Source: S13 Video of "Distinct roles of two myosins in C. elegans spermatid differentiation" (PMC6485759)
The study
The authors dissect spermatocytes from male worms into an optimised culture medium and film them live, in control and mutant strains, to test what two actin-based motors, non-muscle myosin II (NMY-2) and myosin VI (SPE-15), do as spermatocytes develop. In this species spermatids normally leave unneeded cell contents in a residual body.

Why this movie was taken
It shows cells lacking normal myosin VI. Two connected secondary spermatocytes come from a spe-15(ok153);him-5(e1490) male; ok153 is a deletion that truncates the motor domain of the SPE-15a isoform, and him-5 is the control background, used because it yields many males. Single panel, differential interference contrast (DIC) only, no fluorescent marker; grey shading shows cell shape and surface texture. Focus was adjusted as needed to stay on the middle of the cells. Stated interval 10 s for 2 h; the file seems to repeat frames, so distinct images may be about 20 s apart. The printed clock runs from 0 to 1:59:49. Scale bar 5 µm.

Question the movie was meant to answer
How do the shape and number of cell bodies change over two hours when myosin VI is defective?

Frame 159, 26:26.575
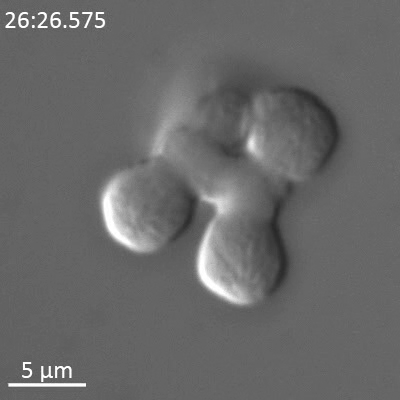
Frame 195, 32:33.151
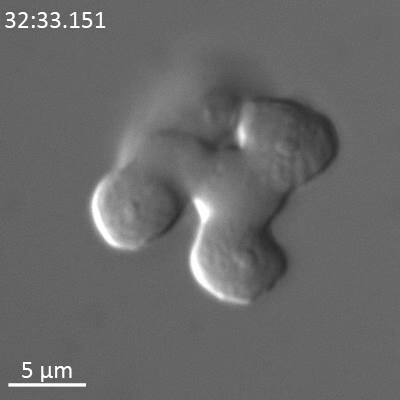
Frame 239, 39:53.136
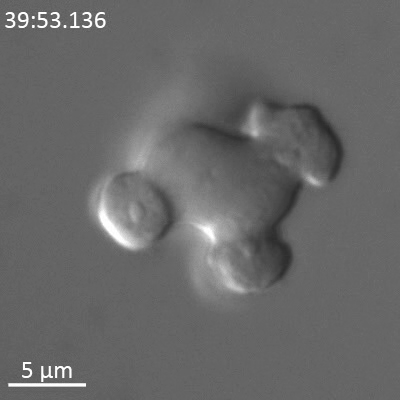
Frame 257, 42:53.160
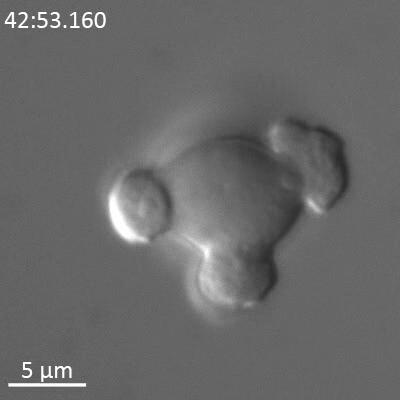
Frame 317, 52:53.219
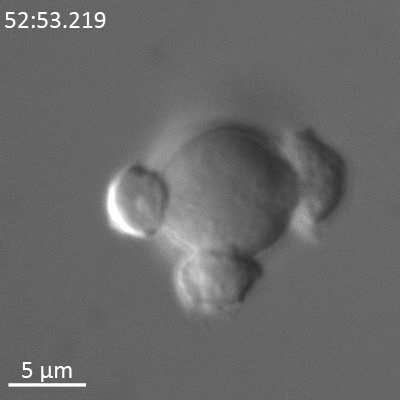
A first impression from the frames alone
A neck that looks wide open keeps organelles out of the residual body for about an hour, then starts leaking before the spermatid collapses. Seen: the neck stays near 4 µm from about 26 to 85 min, while granular texture stays in the lobes and the centre stays smooth. From about 78-85 min granules and streaks appear in the half of the residual body next to this neck, and they fill it by about 94 min. At 85 min the spermatid still projects at nearly full size; most flattening comes after 90 min. Inference: if the neck is truly open, something other than a closed membrane must hold organelles back, such as tethering in the spermatid, a cytoskeletal mesh at the neck, or sustained polarised transport. Losing it could start mixing before the shape collapses. That would make retention and scission separable, with SPE-15 needed for scission but not for the first hour of retention. Focus drift contributes to the texture change, and a thin membrane across the neck cannot be excluded.

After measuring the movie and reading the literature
Sperm contents return through a neck never cut
In one worm cell lacking normal myosin VI, the immature sperm never pinch off the waste body, which stays fairly smooth for tens of minutes and then turns grainy as the sperm sink back; the authors already reported that the contents return, and whether they leak in before the sperm collapse could not be settled from this single-plane movie.

First, what could not be tested: no membrane, organelle or soluble marker was filmed at this neck, and there is no z-stack. The claim of an open neck that holds organelles back is therefore untested, and the measurements concern one neck in one cell.

A nematode spermatid normally keeps mitochondria, gives up other contents to a residual body, and is cut free. Without working myosin VI the cut fails. The first reader proposed an hour of retention behind an open neck, then leakage before collapse.

Parts are seen. The neck outline stays about 5 µm, fringes included, from 26 to 85 min. The residual body turns from smooth to granular, its centre going from 1.20 to 3.46 while the control stays at 1.30-1.48. Between 78 and 85 min, within one focus setting, texture rises six times faster beside the neck than on the far side (0.62 against 0.10 per 10 min). Most flattening follows 85 min. These favour the reader.

Other results do not. Near-neck texture was already rising at 55-65 min, with lumps on the residual-body side at 61 min. The spermatid had lost about a quarter of its projection by 85 min. Texture leads shortening at 65 and 84 min but not at 77, so order is unsettled. A dark line spans the neck from 78 to 85 min, appearing and vanishing at focus steps; it proves no septum but forbids assuming none. Late, the neck is as wide as the spermatid and may be an overlap.

Repetition is thin. No other spe-15 movie opened runs long enough (0 of 2). In S12, 1 of 2 pairs shows ribosome-poor material entering from about 20-25 min, and control residual bodies can also show small holes. S10 is inconclusive. By eye, Fig 6D shows a smooth residual body with projecting spermatids to 60 min in a second allele.

The paper already separates segregation from cutting: mitochondria segregate without SPE-15 and return as spermatids retract, with counts and 0/36 seals; this cell is Fig 4A to 60 min. Latrunculin-treated controls also stay connected. What is left is the later time course of one neck.

Slow return through an unsealed neck during retraction is most likely (0.70); separate retention (0.15) and a failing partial membrane (0.12) remain open. A membrane marker with mitochondria in 3D would decide.

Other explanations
1. Retention behind a truly open neck (tether, mesh or transport) that fails before collapse. For: no narrowing; 0/36 sealed in hc75; steep near-neck rise at 78-85 min and slight lead over shortening; Fig 6D smooth to 60 min; in control cells given Latrunculin A, connections stay unsealed (100%, n=20) with the RB still looking smoother than the spermatids at 40 min (by eye), so retention without a seal may be ordinary. Against: no marker; lead absent at 77 min; S12 mixes from about 20-25 min in 1 of 2 pairs. Likelihood 0.15.

2. A membrane across part of the neck to about 85 min, then lost. For: line at 465-505, then lost. Against: both transitions are at focus steps; boundary lines also appear in transmitted light in S10, although hc75 necks are unsealed by actin. Could be the RB rim beside an overlapping spermatid. Likelihood 0.12.

3. Focus alone. Against: rises within one setting and threefold final change. Slow drift within a setting cannot be measured. Likelihood 0.03 as sole cause; certain contributor.

4. RB ageing. Against: control smooth to 120 min. For: no marker. Minor, below 0.03.

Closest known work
Nearest: PMC6485759 (opened), the source. Same: early segregation without SPE-15, no seal, later return, this very cell. Differs: return tied to retraction; no retention mechanism for organelles. Left as new: only the 60-100 min time course in one ok153 neck, with an unsettled slight lead of texture over shortening.
PMC8021524 (opened, passages): review; SPE-15 ring closes the membrane, loss impairs segregation; no retention phase.
PMC11040104 (opened, passages): cites Kelleher 2000 for gross defects of RB and budding spermatids; no timing. Kelleher 2000 itself not read.
PMC13645734 (opened, passages): membranous organelle cargo transport; passages do not treat an open neck.
PMC9713428 (abstract only): Auanema partitioning; different process.

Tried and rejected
Row width below the RB was contaminated by halo and replaced. Projection spikes are outline failures, excluded. Neck-line valley depth is not specific. Focus-step removal failed for the far sector, which then falls back (0.34 at 84 min, 0.07 at 88), so step-removed values are only indicative. S10 RB texture rises 2.1->2.8 by frame 38 while its spermatid rises 3.5->6.7, consistent with focus change; its background box was contaminated (above RB values) and frame 41 is rescaled, so S10 is inconclusive and my earlier 'no clear mixing' is withdrawn. S12: only the lower pair shows a trend; masks merged in some frames. S7 has no RB.

